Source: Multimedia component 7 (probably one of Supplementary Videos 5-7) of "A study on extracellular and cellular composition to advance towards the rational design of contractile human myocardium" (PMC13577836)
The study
The authors print polycaprolactone fibre scaffolds with hexagonal pores by melt electrowriting, cut them with an 8 mm punch, and fill them with cardiomyocytes and cardiac fibroblasts derived from human induced pluripotent stem cells (line ESi007-A) in a hydrogel. They compare two hydrogels (fibrin, GelMA) and several cell ratios.

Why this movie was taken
It belongs, most likely, to the set comparing fibrin tissues seeded with 0, 5, 10 or 20% fibroblasts, filmed after 2 weeks of culture; the percentage here is uncertain. These scaffolds have 20 printed layers (about 200 µm thick). The view is a single low-magnification panel of a whole tissue; no fluorescent marker is described for it. The honeycomb pattern is the scaffold. No clock or scale bar is visible, and frame interval is not given.

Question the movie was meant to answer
Does the whole tissue move or deform its scaffold, and if so, how is any motion distributed in space and time?

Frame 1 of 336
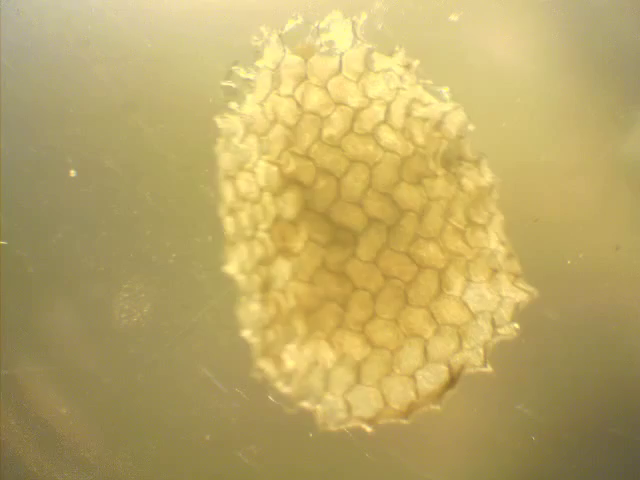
This is a small piece of engineered human heart muscle: stem cell-derived cardiomyocytes, probably with some cardiac fibroblasts, held in a hydrogel (most likely fibrin) inside a hexagonal polycaprolactone mesh. In such tissues, cardiomyocytes typically fire spontaneously. Each action potential admits calcium, which releases more from the sarcoplasmic reticulum and lets myosin pull on actin, while gap junctions pass excitation from cell to cell. Fibroblasts remodel the matrix and apply slower, sustained traction. The gel carries both forces to the fibres, which bend and can store elastic energy for recoil during relaxation. With no calcium or voltage reporter, the movie can test only the mechanical outcome: whether the mesh moves, and whether its regions move together.

The tissue already seems to have reshaped its scaffold. A construct punched as a round disc is now an elongated oval, and many central pores are squeezed into rounded or oblong outlines, while some near the lower rim remain closer to hexagons. The flanks are crowded and blurred, as if curling out of the focal plane, so tilt may account for part of the narrowing. Two weeks of cell-driven compaction is the likeliest cause, though handling could contribute. The pores look filled with continuous translucent material, which could couple neighbouring pores. A single frame cannot show whether the tissue is beating.

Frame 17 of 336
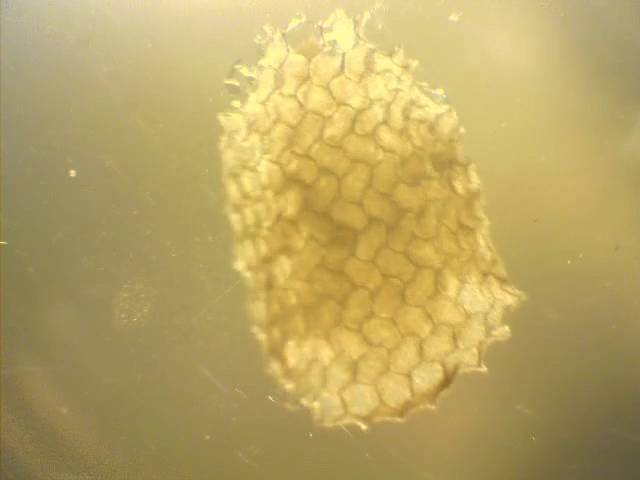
The tissue is beating: the frames catch the end of one relaxation, a rest, and a strong new contraction. Both flanks spread outward at frame 4, widening the waist by about an eighth, hold through about frame 12, then draw inward together. The waist is about 8% narrower than rest by frame 14 and 18% by frames 16-17. Debris beside the tissue stays put, so neither stage nor camera motion explains this. Excitation is probably spreading through coupled cardiomyocytes, with calcium-triggered crossbridge cycling pulling on the fibres; the outward return fits calcium removal plus elastic recoil of fibres and matrix.

The strain is uneven. Length shortens by only a few per cent. Central pores are already squeezed across the short axis by about 6%, but pores along the flanks crowd and foreshorten far more, so the sheet is probably curling as well as shortening in plane.

Frame 1 therefore caught a partly contracted tissue, and some of the narrowing I credited to compaction was active; the rested outline is still oval, so a lasting deformation remains.

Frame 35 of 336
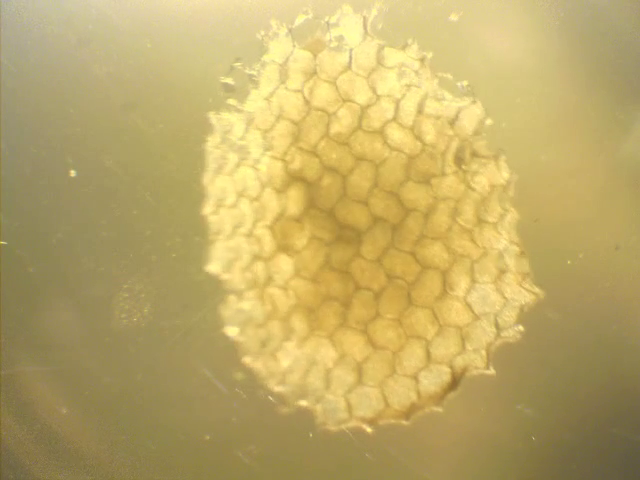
The tissue completes its contraction and then relaxes. Both flanks keep pulling inward to a peak around frames 22-27, when the waist is about 28% narrower than now. By frame 29 release has barely begun, yet by frame 30 nearly all of the width is back. Both flanks shorten and release together, which fits electrically coupled cardiomyocytes, although a fast activation wave would be missed at this sampling. Relaxation outpacing shortening is unusual for heart muscle; probably, as calcium falls and crossbridges detach, the bent fibres and curled sheet spring open.

At the peak, central pores become kidney-shaped with wavy walls, yet they shorten across the tissue by only about 9%, and length by about 3%. The left flank shrinks to a dark, nearly edge-on band, so curling accounts for much of the narrowing at the waist. Pores at the lower rim barely deform. Pores reopen toward hexagons now, which suggests mostly elastic bending; hexagonal melt-electrowritten meshes can take 35-40% strain before plastic deformation (PMC11442423).

The sheet does not land quite where it began: on release its upper end swings about 2% of the width toward the right flank, while the lower end shifts under 1%.

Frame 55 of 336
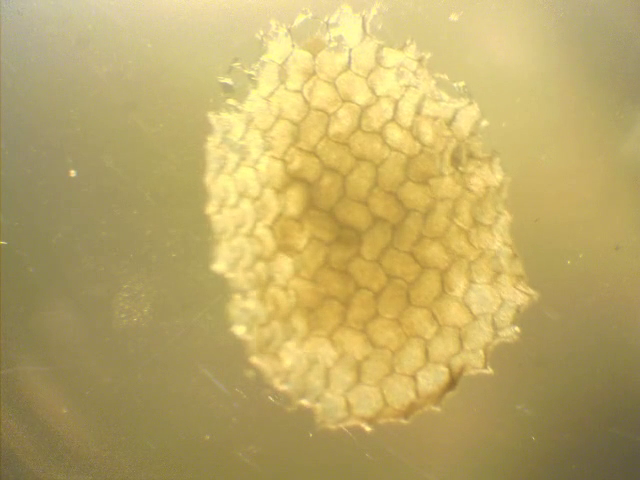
The tissue finishes relaxing, rests, and begins another beat. The left flank creeps outward by only about 1% of the tissue's width until roughly frame 45, then holds through frame 52. A fast recoil followed by a small slow tail suggests viscoelastic drag from the gel, cells and fluid, perhaps with some lingering crossbridge tension.

By frame 55 both flanks have started inward, narrowing the waist by about 5%. The left moves further than the right, and its lower part further than its upper, while the upper end stays put and central pores hardly change. This probably reflects easier bending of the left flank rather than earlier excitation there, which this sampling cannot resolve.

Contraction onsets now lie about 40 frames apart, with roughly half of that spent shortening and relaxing. Whether pacemaking is regular needs more beats; the earlier rest looked shorter. The oval outline persists at full rest, so that deformation is not simply part of the beat.

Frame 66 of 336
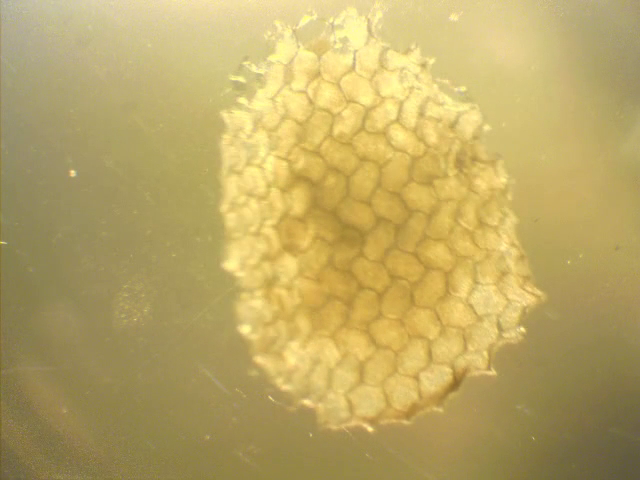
The tissue completes a second full contraction and springs most of the way open. Its waist loses about a fifth of its width between frames 55 and 57, changes little to 59, tightens again by 61 to about a quarter below frame 55 (28% below rest), and stays near that peak through 64. By 66 most of the width is back. Repeated video frames could exaggerate these steps and holds, but the fast first step weakens my claim that relaxation outpaces shortening.

The deformation repeats the earlier pattern: the left flank turns into a dark, nearly edge-on band, central pores buckle and reopen, and the lower rim stays hexagonal. Such repeatability suggests that fixed mechanics, probably scaffold stiffness and cell distribution, set where the sheet folds. At 66 the left flank still lags its frame 55 position by about 5% of the width, while the right has recovered. The central pores sit about 1% further toward the right flank, so displacement of the whole sheet explains a little of this lag; the rest fits slow viscoelastic unfolding.

Releases are about 36 frames apart and the contracted phase is shorter than in the first beat, roughly 10 frames against 14, although uneven frame timing could explain that.

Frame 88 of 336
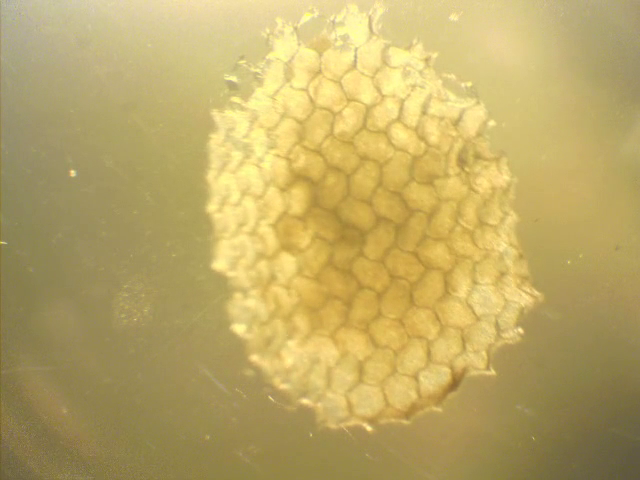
The tissue finishes its second relaxation, rests, and begins a third beat. The left flank covers most of its remaining return by frame 70, gains a little more by about 73-77, and then stays nearly still through 84. The upper right flank also spreads by 2-3% of the width until frame 70. Together they widen the upper waist by roughly 7%, while the central pores barely move. This second fast release with a slow tail supports viscoelastic return: with most crossbridges probably detached, bent fibres recoil against drag from the gel, cells and fluid.

The mesh returns to nearly the same crowded, oval outline, which argues against much additional lasting deformation per beat. Its position is not restored, however: as after the first beat, the upper end has stepped about 2% of the width toward the right flank and stays there, so the tissue is turning slightly about its lower end.

During this quiet phase, pacemaking cardiomyocytes were probably drifting back toward threshold, though voltage is not visible. At frames 86-88 both flanks sit inward, narrowing the waist by about 2-3% while the central pores stay put, so shortening has restarted about 32 frames after the previous onset.

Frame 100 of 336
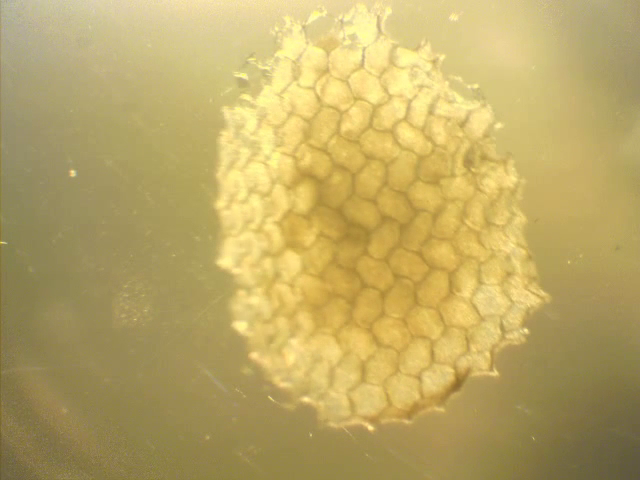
The tissue completes its third contraction and springs open. The waist loses about a fifth of its width by frame 90 and peaks near 92-94, roughly a quarter narrower. It loosens slightly by 96, then opens mostly between 98 and 100. Shortening and release are now both steep, around a contraction held for several frames, as expected if calcium keeps crossbridges cycling before elastic recoil takes over. The left flank folds and central pores buckle as before.

At frame 100 the upper and middle tissue lies about 1-2% of its width further toward the right flank than at frame 88, while the lower end has moved less and the debris not at all. During the pull the upper end stayed at the same place across the short axis while the lower end was drawn the other way by about 1%; on release the lower end comes back and the upper end swings over. This is the third such step in three beats. Uneven recoil of a loosely held tissue is the likely cause, with different parts gripping the dish during pull and release, though fluid motion could contribute.

Release intervals are about 36 and 34 frames, and onset intervals about 40 and 32, so pacemaking looks only fairly regular.

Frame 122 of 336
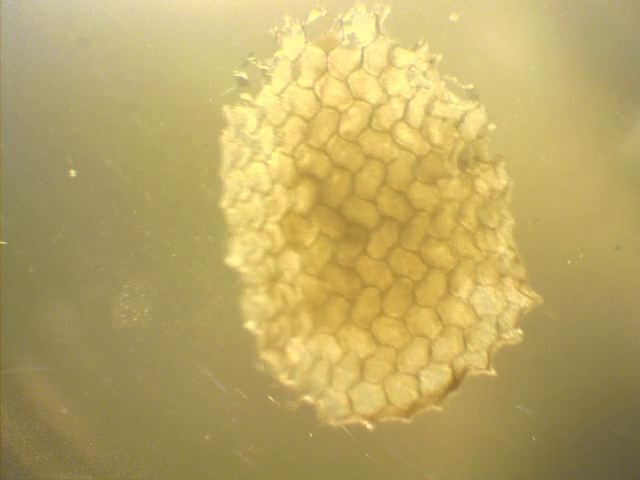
The tissue completes its third relaxation, rests and begins a fourth contraction. The left flank moves outward by roughly 3% of the waist width, most of it by frames 104-107 and the rest in small steps to 118. Central pores and the right flank barely move, so this is real spreading of the left flank, probably slow recoil of fibres and matrix against fluid drag. The whole tissue also keeps the position it reached on release: its upper end stays about 2% of the width beyond its place before the beat, so that displacement is a lasting step rather than a sway.

Between frames 118 and 122 both flanks draw in, narrowing the waist by about 8-10%, while the upper end and central pore shapes hardly change. Calcium-triggered crossbridge cycling has probably restarted across the coupled cardiomyocytes, with the freer edges yielding before the middle buckles. At the waist the left moves about twice as far as the right, although near the upper end the two are similar, which supports my frame 55 suggestion that the left bends more easily.

This onset comes about 34-36 frames after the last, and rest again restores nearly the same oval outline.

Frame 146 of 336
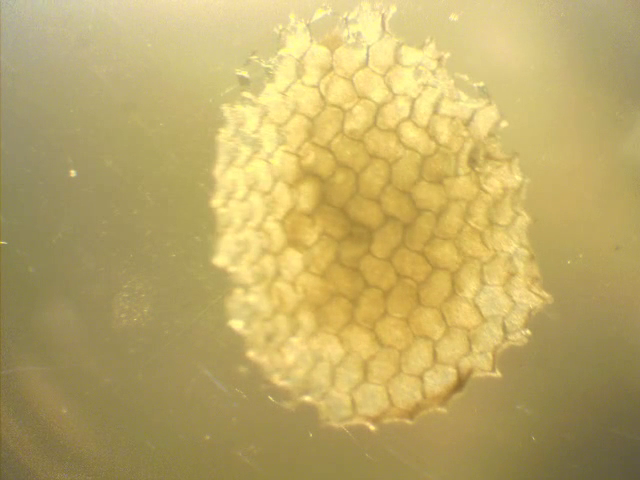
The tissue completes its fourth contraction, springs open and rests. Its waist narrows by nearly 20% from frame 122 to 126 and by about a quarter by frame 130, roughly 30% below its rested width. Release is caught halfway at 132, and by frame 134 nearly all of the width is back. The left flank again folds into a dark, nearly edge-on band and central pores buckle, while the lower rim stays hexagonal, so active cardiomyocyte tension is meeting the same mechanical layout each beat.

From frames 134 to 146 the left edge spreads by only about 1% of the width, and the central pores do not move. This beat therefore shows no clear slow tail, so any viscous lag here must be small or finished by 134. The release itself again carries the sheet with it: the upper end steps nearly 2% of the width toward the right flank and the centre about 1%, and both stay there.

Release falls about 32 frames after the last, consistent with the earlier 34-36. Diastole probably continues at 146, with calcium low and pacemaking cells drifting toward threshold, though neither is visible.

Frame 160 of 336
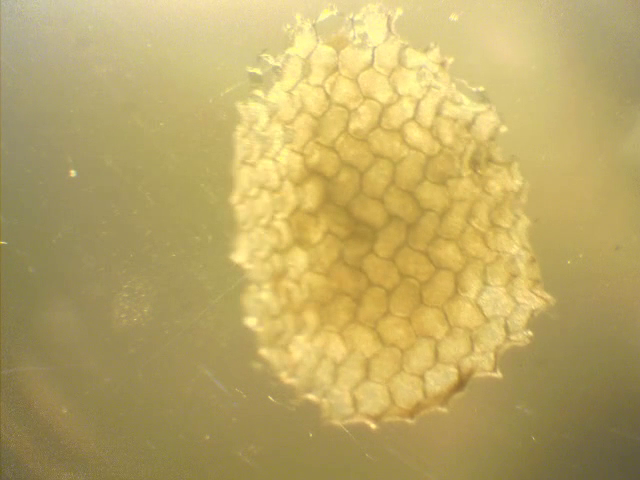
The tissue rests through frame 148, contracts a fifth time and reopens most of the way. Its waist is about 5% narrower at frame 151 and 27-29% narrower by 153, then holds through 157 as the left flank folds nearly edge-on and central pores buckle. Release is now caught partway: at 158 the waist is still about a sixth to a fifth narrower, and at 160 about 7%. A graded release fits crossbridges detaching as calcium falls, with bent fibres helping to push the sheet open.

At 160 the right flank has nearly recovered, but the left remains inward by about 6-8% of the waist width, against only about 1% for the central pores. The sheet's step toward the right flank cannot explain that, so incomplete left-flank unfolding contributes, perhaps through local stiffness or fluid drag.

Both onset and release come about 28-30 frames after the previous ones, so the pacemaking is less regular than it looked. Onset intervals shortening from 40 frames suggest quickening pacemaker firing, though uneven frame timing could mimic it.

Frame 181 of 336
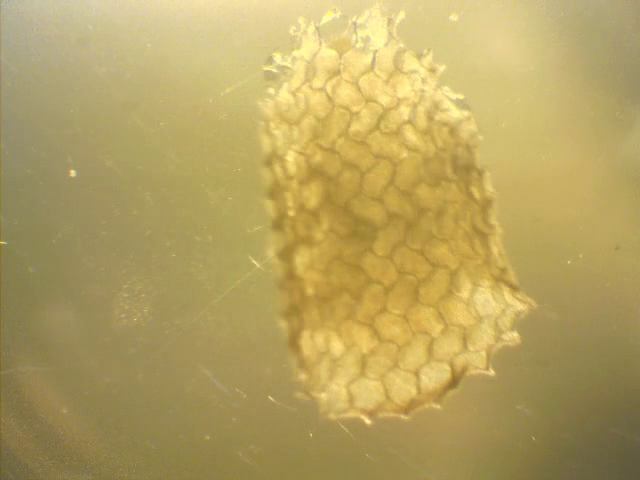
The tissue finishes its fifth relaxation, rests briefly and contracts a sixth time. From frames 160 to 167 the left flank moves outward by about 5-6% of the waist width, most of it by 163, while central pores shift by under 1%. This is unfolding of the edge rather than displacement of the sheet. Bent fibres probably push the edge open against fluid and matrix drag; the fourth beat, already open when first seen after release, may have hidden a similar phase.

After a rest through 174, both flanks draw in, narrowing the waist by about 13% at 177 and 30% at 181, where release is not yet visible. At 177 the lower left flank darkens and crowds before the upper part; this could be local curling or a hint of earlier activation. By 181 the whole flank is folded and central pores buckle, while the lower rim stays hexagonal.

Onset follows the last by about 23-29 frames, supporting quicker pacemaking. The added time comes mainly out of diastole, since peak narrowing is undiminished.

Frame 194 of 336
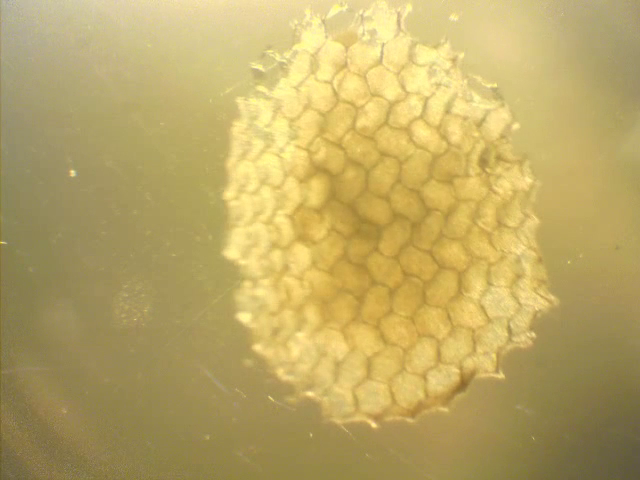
The tissue holds its sixth contraction, then springs open. The left flank stays folded nearly edge-on through frame 187, with the inner pores still buckled; release has begun by 188, and by 190 the waist has regained about 70% of its lost width. Cardiomyocytes probably sustain tension while calcium remains high; as crossbridges then detach, bent fibres help to push the sheet apart. Upper and lower parts of the flank have both reopened by 190, giving no sign of the lower-first order suggested at 177.

From 190 to 194 the left edge spreads another 5% or so of the waist width, slowing as it goes, and the right flank spreads by about 2-3%, while central pores shift by under 0.5%. This repeats the late unfolding of the fifth beat and supports recoil against fluid and matrix drag. The upper end once more settles about 2% of the width closer to the right flank's side than before the beat.

Release comes about 30 frames after the last, against 28 before, so the rhythm has at least stopped quickening and I leaned too hard on that idea.

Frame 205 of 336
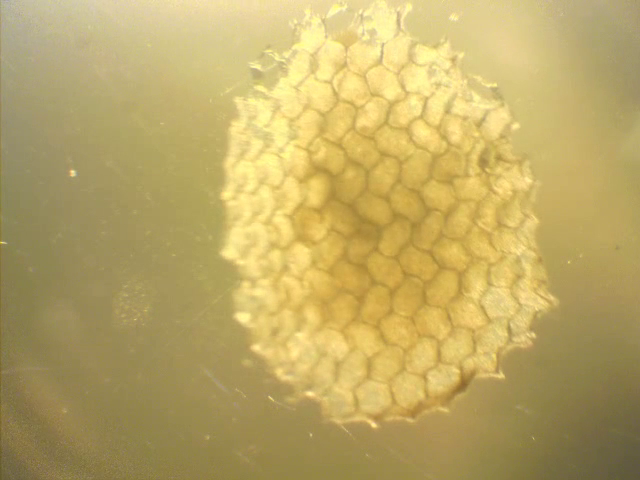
The tissue finishes its sixth relaxation and then rests. The left flank spreads outward by only about 1% more of the waist width, nearly all of it by frame 198, and then stays still through 205, while the central pores and right flank hardly move. The late unfolding therefore slows and stops roughly 10 frames after the main release, as expected if bent fibres recoil against fluid and matrix drag until stress in the sheet balances. The mesh settles back into almost the same crowded oval, with no sign of deformation building up from beat to beat.

No new contraction has begun by 205, at least 28 frames after the sixth onset was visible at 177. The current cycle thus matches or exceeds the previous 23-29 frame onset interval, which further weakens the idea of steadily quickening pacemaking. Cycle length more likely varies from beat to beat, or frame timing is uneven. Calcium is probably low and pacemaking cells are drifting toward threshold, but the movie shows only mechanical rest.

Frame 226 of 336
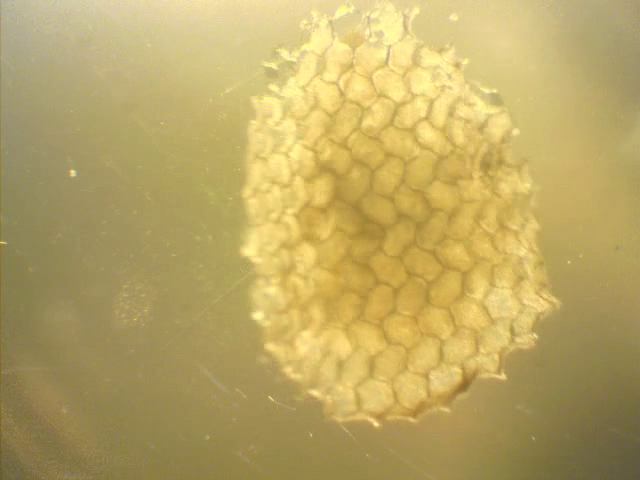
The tissue beats a seventh time, and once again its release is caught partway. It rests through frame 209, and both flanks edge inward at 212, though by only about 2% each. The waist is then roughly 12% narrower at 215 and almost 30% narrower by 219, and holds near that peak at 223 while the left flank folds nearly edge-on and inner pores buckle. Sustained calcium probably keeps crossbridges cycling through this hold.

By 226 the right flank has essentially recovered, but the left remains inward by about 6% of the waist width, against 1% for the central pores. This matches frame 160, so a slower left-flank unfolding recurs, consistent with local stiffness or fluid drag.

Onset follows the last by roughly 32-38 frames and release by 33-39, so the cycle has lengthened, contradicting progressive quickening. The longer rest did not bring a clearly larger contraction. At 215 the lower left flank again crowds before the upper part, as at 177; a fixed curling pattern or earlier local activation could explain that.

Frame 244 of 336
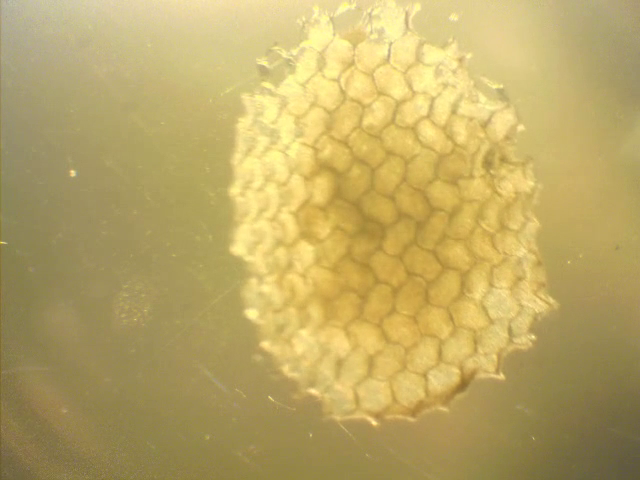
The tissue finishes its seventh relaxation, rests and starts an eighth contraction. After frame 226 the left flank spreads outward by about 5% of the waist width and the right by about 1-2%. Most of this comes by 229 and it is nearly complete by 232, while the central pores shift by well under 1%. This repeats the slow unfolding after the fifth and sixth beats and fits bent fibres pushing the curled edge open against fluid and matrix drag once most crossbridges have detached. The flank then stays almost still through 241, with the same crowded oval outline as in earlier rests, although the upper end has again come to rest about 2% of the width beyond its previous place.

By 244 both flanks have moved back inward, the left by up to about 2% and the right by about 1%, while the central pores stay still. Because the two sides approach each other, this is shortening rather than displacement of the sheet, so calcium-triggered contraction has probably restarted, although buckling is not yet visible. This onset follows the last by about 32 frames, and cycle length is varying rather than trending.

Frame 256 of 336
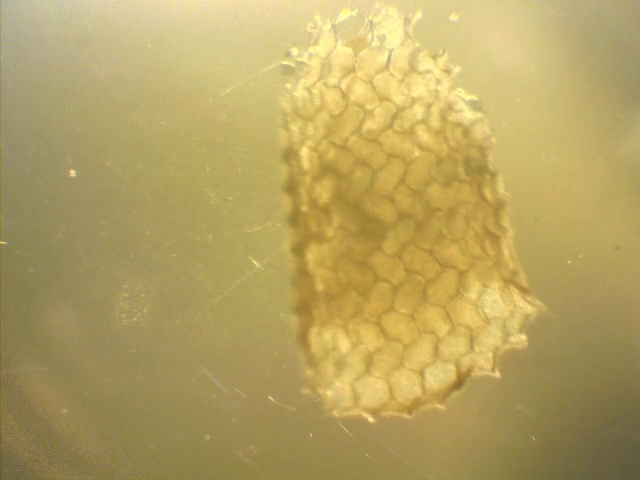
The tissue contracts an eighth time and is still holding near peak at frame 256, confirming that the small inward shift at 244 was an onset. Both flanks draw in, leaving the waist roughly 10% narrower by 246, 25% by 250 and almost 30% by 254-256, while length and the lower rim hardly change. Calcium-activated crossbridges across the coupled cardiomyocytes are probably sustaining this tension.

The image barely changes within 246-248, 250-252 and 254-256, so repeated video frames probably create these steps. The rapid jumps I described earlier are therefore weak evidence for contraction speed.

By 250 the lower and middle left flank has folded into a dark band while the upper part stays bright; by 254 the fold reaches higher. This lower-first order resembles the seventh beat, favouring a consistent mechanical or activation pattern, though contraction spread alone cannot separate local activation from easier curling. Central pores buckle as before, and peak narrowing remains undiminished, so nothing suggests fatigue.

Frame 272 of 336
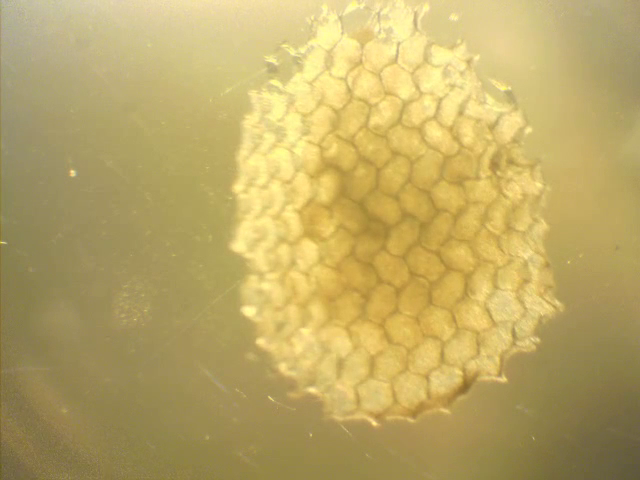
The tissue ends its eighth contraction, relaxes in stages and then rests. As calcium falls and crossbridges detach, the waist is still about 20% narrower than rest at frame 259 and about 8% at 261, and is nearly open by 264. Both flanks release together at first. The left edge then spreads a further 4% or so between 261 and 264 and the right by 1-3%, while central pores shift by under 1%, repeating the late unfolding of earlier beats as bent fibres push the curl open.

At 259 the upper and lower left flank are brightening by similar fractions, and the lower edge has moved back outward at least as far as the upper. The region that folds first therefore shows no clear delay in reopening, which leaves both easier curling and earlier activation possible there.

The mesh then settles into its usual crowded oval, with the upper end again displaced by about 2% of the width toward the right flank's side. There is no clear new onset by 272, about 28-31 frames after the eighth began. Release follows the last by about 34 frames, so the rhythm still shows no trend.

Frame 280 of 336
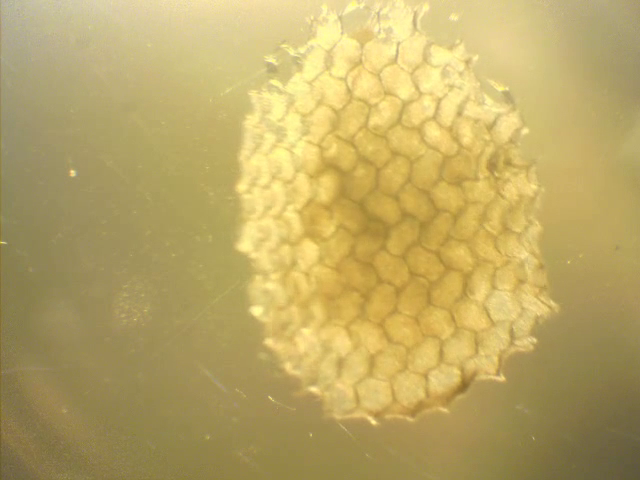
The tissue stays at rest through frame 279, then begins a ninth contraction at 280. The left flank moves inward by about 2-3% of the waist width and the right by about 1%, while the central pores, ends and lower rim hardly change. Because the flanks move toward each other, this is shortening rather than sway. Calcium has probably risen again across the coupled cardiomyocytes, with too little tension yet to buckle the middle.

The lower left flank shifts roughly twice as far as the upper left, before any dark fold appears. That extends the lower-first pattern of earlier beats to the very start of contraction, but it still cannot separate easier bending from earlier activation.

This onset follows the last by about 35-39 frames, one of the longest intervals so far. The tissue had already reopened by about 264, so much of the cycle was diastole, as expected if pacemaking cells reached threshold late. Cycle length therefore varies without quickening, though uneven frame timing could contribute.

